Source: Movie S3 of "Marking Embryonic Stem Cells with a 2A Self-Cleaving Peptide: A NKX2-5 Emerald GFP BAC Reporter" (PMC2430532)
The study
The authors build reporter cassettes that link a fluorescent protein to a gene through a 2A peptide. They put emerald GFP (EmGFP) into a human BAC carrying NKX2-5, an early heart-muscle marker, and introduce it into mouse E14 embryonic stem cells, which they differentiate into cardiomyocytes as embryoid bodies.

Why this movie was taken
It is a control for the reporter imaging. It shows live reporter cells at day 11 of hanging-drop differentiation, in an area chosen as beating. The same area was filmed with the GFP filter (Movie S1) and in phase (Movie S2). Here the rhodamine filter is used; no red label is described for this movie, so the channel is meant to report autofluorescence. The caption also says "phase microscopy", but its title, the Movie S1 caption and the dark red last frame point to rhodamine. Single panel, Zeiss Axiovert 200M inverted microscope. The first frame is blank white. The printed clock runs from 0 to 000:01:10.578 (read as about 71 s) over 201 frames, about 0.35 s apart on average. No scale is given.

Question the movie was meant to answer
What signal, if any, does this area give in the rhodamine channel, where, and does it change over time?

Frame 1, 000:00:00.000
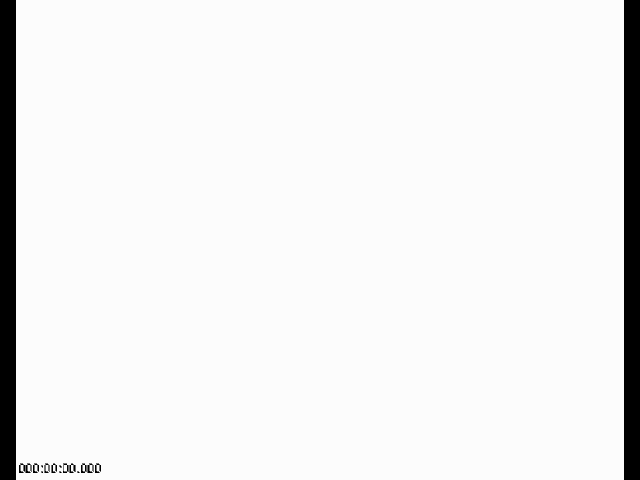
The system is a patch of mouse E14 embryonic stem cells after 11 days of hanging-drop differentiation, chosen because it was beating. In embryoid bodies generally, some mesodermal cells switch on Nkx2-5 and become cardiomyocytes. Their pacemaker-like depolarisations spread through gap junctions, calcium enters and is released from the sarcoplasmic reticulum, and sarcomeres shorten rhythmically, tugging on non-muscle neighbours. Here the cells also carry a human NKX2-5 BAC, in which a 2A peptide lets EmGFP be made as a separate protein from the same transcript, so EmGFP should report NKX2-5 promoter activity.

The rhodamine filter should largely exclude EmGFP, and no red label is described. Any signal would therefore probably come from endogenous fluorophores such as flavins (weakly, through their emission tail), lipofuscin-like granules or porphyrins, or from dying cells, with some EmGFP bleed-through possible. The test is whether the area glows without the reporter's help, since broad autofluorescence could be mistaken for EmGFP. A signal fixed to beating cells could also shift or flicker as they contract.

The cells' present state cannot be read: at clock zero the field is uniformly blank, with no cell outline or gradient. It is not evidence of intense autofluorescence, and beating cannot yet be judged.

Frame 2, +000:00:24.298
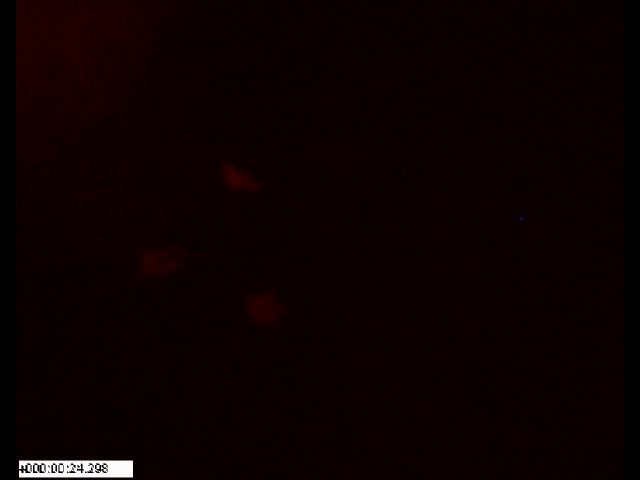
Most of this culture emits almost nothing through the rhodamine filter, so most cells here hold few fluorophores that are excited and emit in this band. That includes the broad EmGFP-bright sheet of the companion GFP movie, which is at most barely above background here. Three separate patches do glow faintly: one wedge-shaped, one mottled and irregular, one compact with a ragged edge. Each may be a cell or small clump.

EmGFP bleed-through is therefore an unlikely source. The compact patch gives about half the GFP-channel signal of the bright EmGFP tissue, yet glows many times more strongly here, and its light in the GFP channel is shifted to longer wavelengths. That is what a broadly emitting endogenous pool would give, such as lipofuscin-like granules or the contents of dying cells. The wedge-shaped and mottled patches lie within or under the EmGFP-positive tissue.

The weak haze toward one corner lies over the thick, opaque part of the culture seen in the phase movie, so it is probably out-of-focus autofluorescence from the embryoid-body core. The drop from the blank opening frame is not a cellular change, and one readable time point cannot show beating.

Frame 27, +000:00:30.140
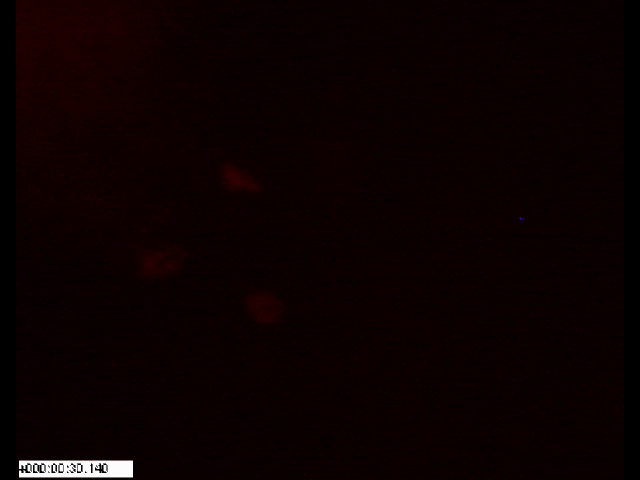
The glowing cells or clumps are being tugged by a beating tissue. Over these six seconds all three shift briefly together about four times, roughly 1.6 to 1.9 seconds apart, and return within about a quarter second. The wedge-shaped and mottled patches move by only about a fiftieth of their width, which is easy to miss by eye, and the compact one moves less. They move toward the EmGFP-positive tissue, which beats at about the same rate in the companion GFP and phase movies. The shift moves each patch largely as a whole, so it does not show whether these cells contract or are only pulled by neighbours.

Their outlines otherwise keep their places, but their signal falls by about 5%. Bleaching under the lamp is the likeliest cause, because loss of cell contents would not be expected to dim three separate patches and the haze together. The compact patch has a dimmer centre, faint in any one frame. The rest of the culture stays almost dark, so no new source of autofluorescence has appeared.

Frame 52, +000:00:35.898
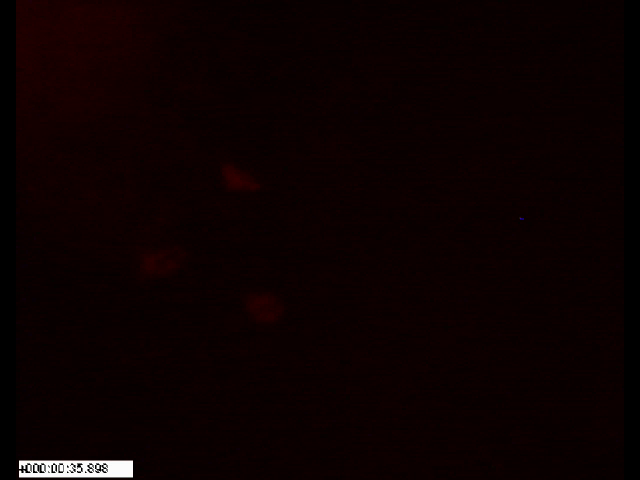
The beat continues to tug the glowing cells or clumps. One clear joint shift of all three comes about 1.4 seconds into this interval, and two weaker ones follow at about 33.4 and 35.5 seconds. This fits a contraction roughly every 1.8 seconds that is so short that sampling every quarter second sometimes catches only its shoulder. In the companion phase movie the tissue at these places is displaced in much the same directions, so the cells are mechanically coupled to the beating sheet, whether or not they contract themselves.

The signal falls by about another 4%, to roughly 91% of its first readable level, as slow bleaching would give.

The mottled patch holds a dim spot with a brighter rim toward one end, and a second dim gap nearer its middle. Both stay in place, so they are probably compartments without fluorophore, such as nuclei or vacuoles, or gaps between cells in a clump. The surrounding culture stays nearly dark.

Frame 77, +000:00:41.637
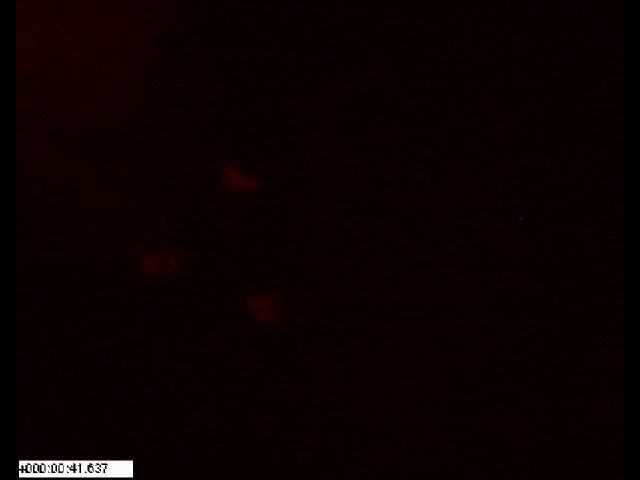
The glowing cells or clumps are tugged three times in these six seconds, at about 37.3, 39.2 and 40.8 seconds, so the beat remains regular at a little over half a cycle per second. The mottled patch moves most clearly at the last two. In other mouse ES cultures at a similar age, beating areas contract about 50 times a minute [PMC5744947], so this tissue, at about 34 a minute, is somewhat slow but not unusual.

The signal has now fallen by about 14% since the first readable moment, and the haze over the thick tissue by slightly more. A weakening lamp alone would dim everything by the same fraction, so bleaching of endogenous fluorophores probably contributes.

The dim, rimmed spot in the mottled patch is hard to pick out in single frames but keeps its place across the interval, as a nucleus, vacuole or gap between cells would. The cells around the patches stay nearly dark.

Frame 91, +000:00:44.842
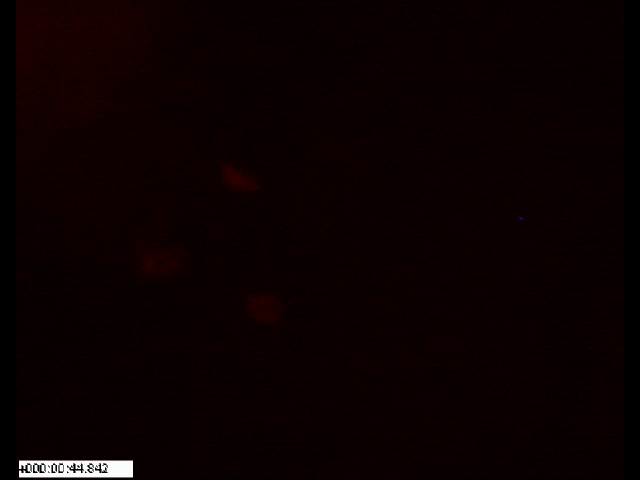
The beating tissue pulls on the glowing cells or clumps twice in these three seconds, weakly at about 42.7 seconds and more clearly at about 44.5 seconds. The gap of about 1.9 seconds fits the established rhythm. The displacement is brief and small, so moments half a second apart can easily pass over it; stillness by eye here is a limit of sampling and blur, not a sign of quiet cells.

The movement does not identify the fluorophore. Debris-laden or dying cells embedded in contracting muscle would be dragged in the same way as living cardiomyocytes. The signal continues its slow decline, now about 16% below the first readable level, without any clear flicker tied to the beat. The cells around the patches stay nearly dark, so if they are beating, they hold too little fluorophore in this band to show it.

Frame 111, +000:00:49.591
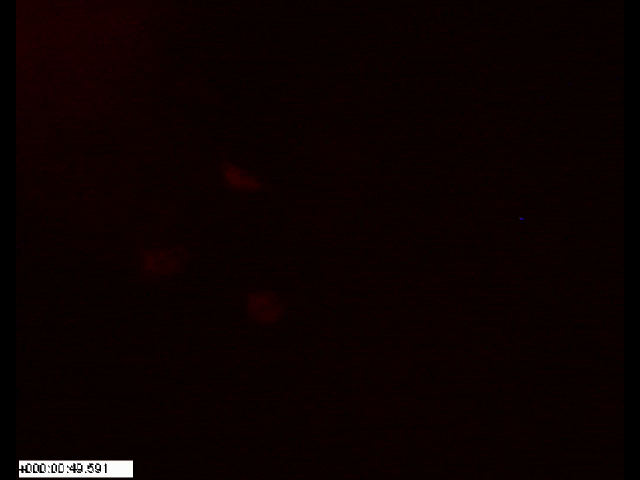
A contraction displaces the glowing cells or clumps at the end of these five seconds. The wedge-shaped and mottled patches reach slightly toward the middle of the EmGFP-positive tissue, and the compact patch shifts a smaller amount. This is one of the largest tugs so far, about a fiftieth of the mottled patch's width. An earlier tug is clear at about 46.2 seconds. One due near 48 seconds barely rises above noise, probably because the short contraction fell between exposures.

Direction and timing agree with a local pull from contracting neighbours, and the patches move as whole pieces more than they shorten. They are therefore coupled to the beating sheet, but need not be cardiomyocytes.

The signal is now about 19% below its first readable level after 25 seconds of exposure. That is probably bleaching, and by itself does not separate lipofuscin-like granules from dying cells. The cells around the patches still emit almost nothing above noise.

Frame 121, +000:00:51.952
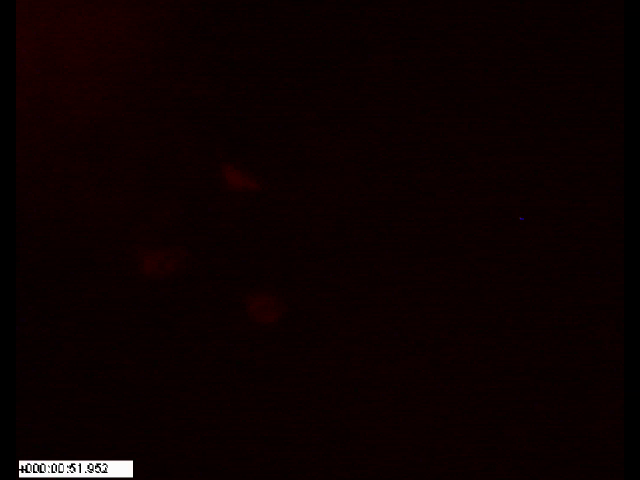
The glowing cells or clumps relax back from the last tug within one frame and are displaced again at about 51.5 seconds, just under two seconds later. The mottled patch shows this second shift clearly; the wedge-shaped and compact ones show little of it, as expected if the exposure caught only part of a short contraction. The sideways reach of the previous interval was therefore part of a recurring beat-linked pull.

The compact patch looks slightly ring-like, with a dimmer centre that is weak in single frames but stays in place. A nucleus excluding cytoplasmic granules, or a thinner middle, could produce this. It does not bear on EmGFP, since bleed-through is already unlikely. The signal is about 20% below its first readable level, and the cells around the patches still emit almost nothing above noise.

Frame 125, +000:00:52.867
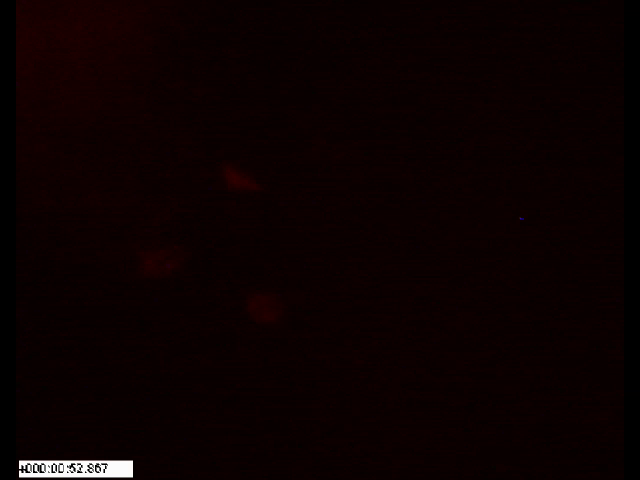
The glowing cells or clumps did not visibly move over this 0.9 second, because the tissue was between beats. The last tug came about half a second before the window opened, and at one beat every 1.7 to 1.8 seconds no contraction was due inside it. The stillness at five moments a quarter second apart therefore shows relaxed, diastole-like tissue rather than cells that do not take part in beating. It also shows how steady the patches are when nothing pulls on them.

The dimmer centre of the compact patch is too close to noise to follow over so few frames, so its apparent filling-in need not be a real change. The slow dimming is too small to register in under a second. The cells around the patches still emit nothing distinguishable from noise.

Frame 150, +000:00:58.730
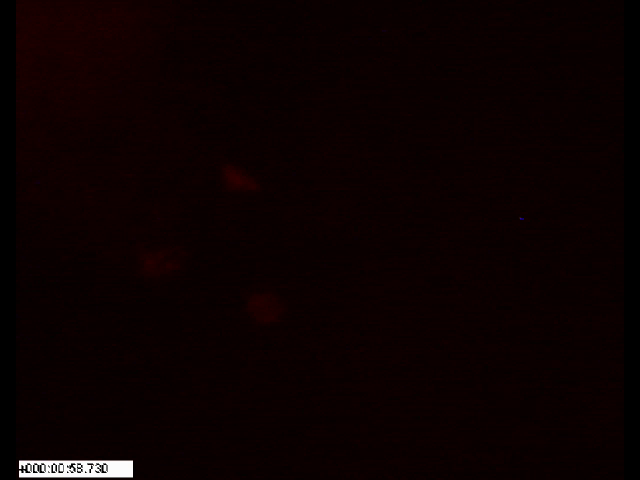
The beating tissue tugs the glowing cells or clumps four times in these six seconds, at about 53.1, 54.8, 56.6 and 58.3 seconds. The spacing of 1.6 to 1.9 seconds gives a steady rhythm of about 34 beats a minute. The first and last are strong in both the wedge-shaped and mottled patches; the compact patch, which lies outside the main EmGFP-positive sheet, moves less. That gradient fits pulling that weakens away from the contracting tissue.

The wedge-shaped patch keeps its tapered outline while it shifts, so it is mainly carried along and any shortening of its own is too small to resolve.

The glow has faded by about 24% after 34 seconds, with the same gradual course in all three patches. This fits bleaching of an endogenous pool under the lamp. The grainier look of the mottled patch at the end does not identify the source.

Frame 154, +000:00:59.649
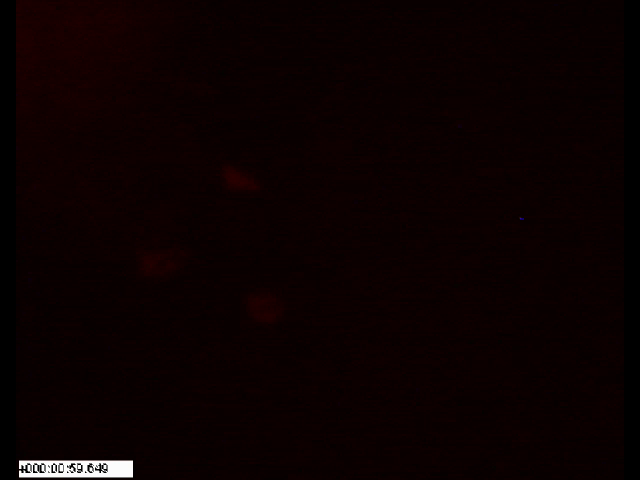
The glowing cells or clumps did not visibly move over this 0.9 second, and the cells around them still emit almost nothing above noise. The previous tug came about 0.4 second before this window and the next was not due until just after it, so the tissue is at rest between beats. Five still moments a quarter second apart are what a beat every 1.7 to 1.8 seconds should give here. They do not argue against the glowing cells being coupled to contracting muscle.

The mottled patch's grainier look has softened again within a second while its outline stays put. Lipofuscin-like granules would not disperse that fast, so that graininess was probably noise, in contrast to the patch's two dim gaps, which keep their places over many seconds.

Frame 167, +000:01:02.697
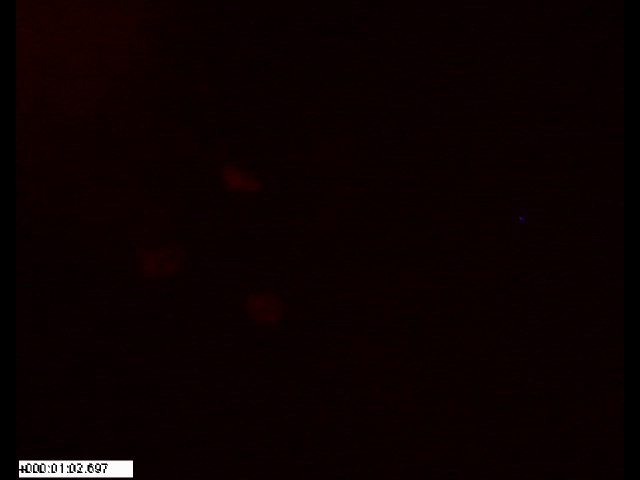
The glowing cells or clumps show no clear tug over these three seconds, although the established rhythm would place contractions near 59.9 and 61.8 seconds. The first leaves only a hint of movement in the wedge-shaped patch, and the second none. The tissue may have missed or weakened a beat, but contractions lasting little longer than one exposure can also fall between frames. Uneven capture of this kind occurs in the companion movies too, where the beating itself is plain, so a real pause cannot be claimed.

The wedge-shaped patch's tip looks slightly blunter and the mottled patch slightly fuller along one edge at the end, but neither change exceeds the noise at these faint borders.

The glow is now about 26% below its first readable level after 38 seconds. The decline is slowing slightly, as bleaching usually does, and the cells around the patches still emit almost nothing.

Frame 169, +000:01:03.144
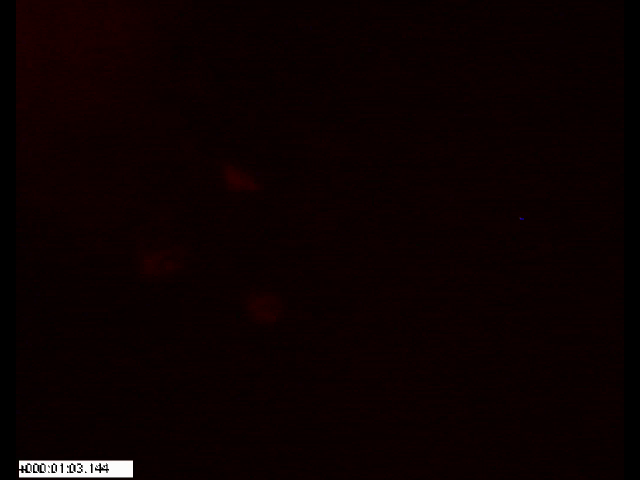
The glowing cells or clumps did not visibly change over this 0.45 second, and the cells around them still emit nothing above noise. Each glow stays in place at three moments about 0.22 second apart. The window is about a quarter of this tissue's beat cycle and no contraction falls inside it, so the stillness simply shows tissue at rest between beats.

The wedge-shaped patch's tip is tapered again, so its bluntness last time was probably noise. The dark culture next to the patches shows only shifting grain with no cell outlines. Much of it is the EmGFP-positive sheet that beats in the companion movies, so it can contract here unseen because it holds too little fluorophore in this band.

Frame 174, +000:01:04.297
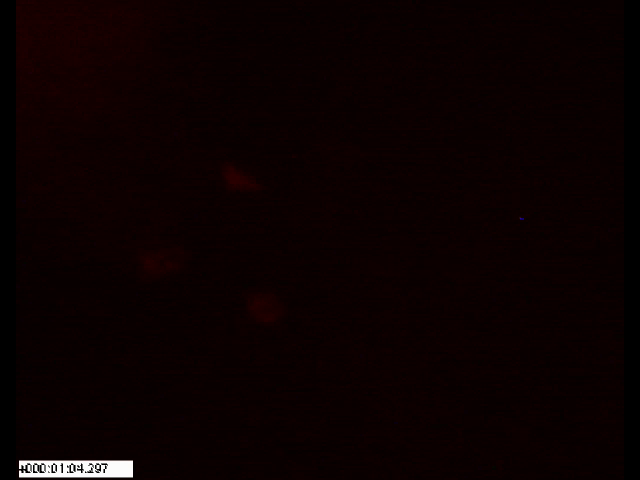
A contraction displaces the glowing cells or clumps at about 63.4 seconds, at the start of this 1.15-second window, and they then sit still until its end. All three patches take part, the wedge-shaped one most clearly, and the shift is over within about a quarter second. Close sampling thus shows the shape of one cycle: a brief pull followed by a longer rest, as expected when the tissue shortens quickly and spends most of each cycle relaxed.

The compact patch's dimmer centre and the mottled patch's dim spots are faintly suggested again. They have kept their places throughout, so they are probably real fluorophore-poor regions, such as nuclei, vacuoles or gaps between cells. None of this identifies the fluorophore, whose signal is now about 28% below its first readable level.

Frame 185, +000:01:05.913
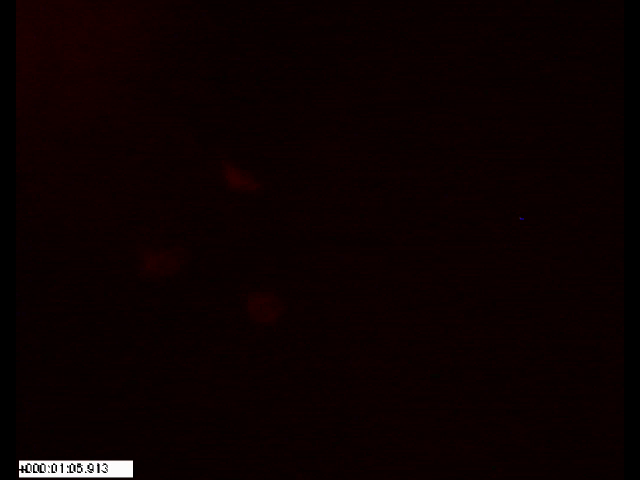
The glowing cells or clumps are tugged again at the end of this interval, clearly in the wedge-shaped and mottled patches and less so in the compact one. A weaker shift near 65.2 seconds, mainly in the mottled patch, fits the beat before it, about 1.7 seconds earlier. The interval lasts about 2.6 seconds, because the clock's blurred seconds digit at its end is a six. The last shift again points toward the EmGFP-positive tissue, so these patches remain attached to the beating sheet.

The compact patch's dim centre is indistinct and the mottled patch looks more evenly filled, changes no larger than the noise between neighbouring moments. The signal has now lost about 30% over some 43 seconds, which fits bleaching of an autofluorescent pool rather than an unchanging one.

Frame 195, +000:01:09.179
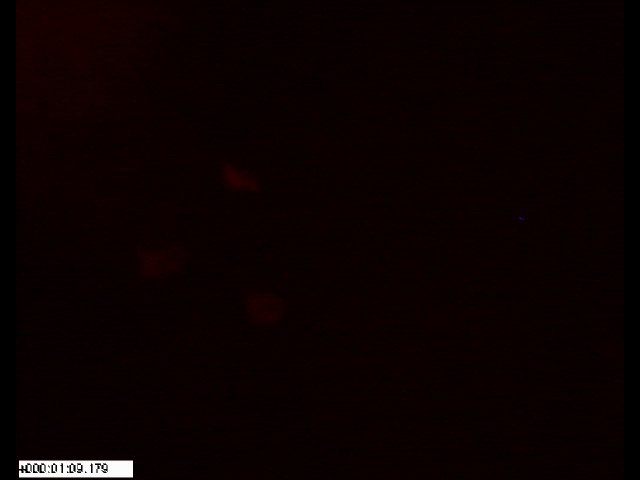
The beat tugs the glowing cells or clumps at about 68.5 seconds, about 1.6 seconds after the last one, in all three patches together. The shift is strongest in the wedge-shaped patch and again lasts no more than about a quarter second. The interval is about 2.3 seconds and holds this one clear contraction, as the rhythm of about 34 beats a minute predicts. Moments spaced by eye around it can look still because most of each cycle is rest.

The mottled patch's dim, rimmed spot toward one end remains in place, which makes a nucleus, a vacuole or a gap between cells the better reading than noise. It says nothing about EmGFP, since the mottled patch glows far more strongly here than EmGFP-bright tissue does. The cells around the patches still emit almost nothing above noise.

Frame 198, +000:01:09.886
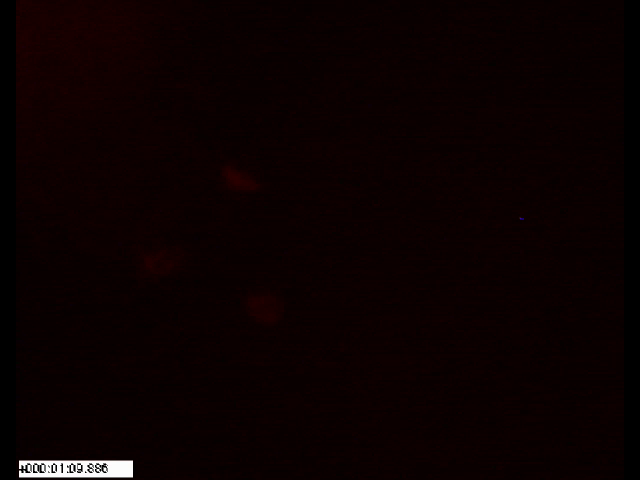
The glowing cells or clumps did not visibly change over this 0.7 second, and the cells around them still emit nothing distinguishable from noise. Each glow stays in place at four moments about a quarter second apart. The last tug came about 0.7 second before this window and the next was not yet due, so the tissue is at rest between beats.

The dim, rimmed spot in the mottled patch varies in contrast from one moment to the next, as noise would make it do, while keeping its average place. It probably remains a real fluorophore-poor region.

The signal is now about 30% below its first readable level after some 46 seconds. A bleachable autofluorescent pool confined to a few cells or clumps, plus the thick tissue behind the haze, is the best reading.

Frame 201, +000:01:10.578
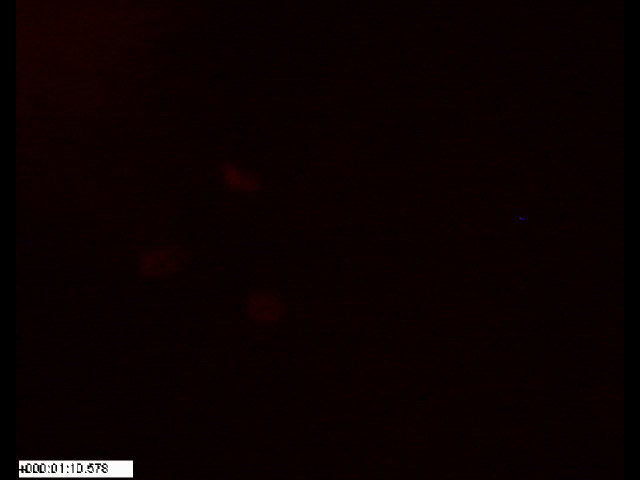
The glowing cells or clumps are tugged once more, at about 70.1 seconds, seen in the wedge-shaped and compact patches but not the mottled one, whose outline is noisier here. The gap of about 1.6 seconds since the last clear tug keeps the rhythm. The area therefore was beating while this channel was filmed, and the dark EmGFP-positive cells that probably do the pulling stay unseen in this band.

The mottled patch again shows a dim spot with a brighter rim, in the same place as before.

Over the roughly 46 seconds of readable film, this area gives a weak signal confined to three cells or clumps plus a diffuse haze over the thick embryoid-body core, and all of it fades by about 30% to 37%, probably through bleaching. EmGFP-bright tissue hardly registers, so bleed-through is unlikely and the patches are probably autofluorescent, as granule-laden or dying cells would be. Where they also show in the GFP movie, as the compact one does, that glow should not be counted as NKX2-5 reporter activity without a further test.

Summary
The system is mouse ES cells after 11 days of hanging-drop differentiation, when some cells become cardiomyocytes. In the reporter BAC, NKX2-5 promoter activity drives one transcript, and the 2A peptide releases EmGFP from it as a separate protein. The rhodamine filter should largely exclude EmGFP, leaving endogenous fluorophores and the contents of dying cells.

At 0 s the field is blank and says nothing about the cells. From about 24 s to 70.6 s, most of the culture emits almost nothing above noise, while three separate cells or clumps glow faintly: one wedge-shaped, one mottled, one compact. A diffuse haze lies over the thick, opaque embryoid-body core seen in the phase movie. Two things change. First, the glow fades gradually, by about 30% to 34% in the patches and 37% in the haze, probably by bleaching. Second, the patches are tugged briefly and together about every 1.7 to 1.8 s (about 34 times a minute), by a fiftieth of their width or less, toward the EmGFP-positive tissue. The GFP and phase movies show that tissue beating at a similar rate. In other mouse ES cultures of this age, areas beat about 50 times a minute [PMC5744947].

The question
This movie, read with its companions, largely answers the question. The area gives little signal in this channel, confined to three faint cells or clumps plus the haze. The signal fades steadily and moves slightly with the beat; tugs at 28.0, 49.6, 53.1 and 58.3 s are among the clearest. No brightness flicker with the beat is evident.

EmGFP bleed-through is unlikely: the brightest EmGFP tissue of the GFP movie barely registers here, while the compact patch, with about half that GFP-channel signal, glows strongly and has longer-wavelength emission in the GFP channel. The compact patch, and part of the GFP-channel glow over the core, are therefore probably autofluorescence rather than reporter. The broad EmGFP sheet has no matching glow here, which supports its being reporter signal, although this channel cannot exclude flavin autofluorescence in the GFP channel. The exact fluorophore is not identified.

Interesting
1. Only three cells or clumps glow. They could be dying cells, phagocytes holding debris, or cells with lipofuscin-like granules, which can emit across much of the spectrum [PMC10624656]. That they are autofluorescent is fairly certain; their identity is not. Reporter-free E14 embryoid bodies, emission spectra and a death dye would separate these.

2. The glowing cells move with the beat. They shift mainly as whole pieces, so they are probably pulled by contracting neighbours, but weak shortening of their own could be hidden. The compact patch, outside the main EmGFP sheet, moves least. I am confident of the rhythm, less so of single beats: near 60 to 62 s two expected tugs are not clear, perhaps because they fell between frames. Simultaneous phase and fluorescence imaging at a higher frame rate would test this.

3. The mottled patch has a dim, rimmed spot and a second dim gap that keep their places throughout, and the compact patch has a dimmer centre. They could be nuclei, vacuoles or gaps between cells. That they are real is fairly certain for the mottled patch and less so for the compact one. Confocal imaging with a nuclear dye would decide.

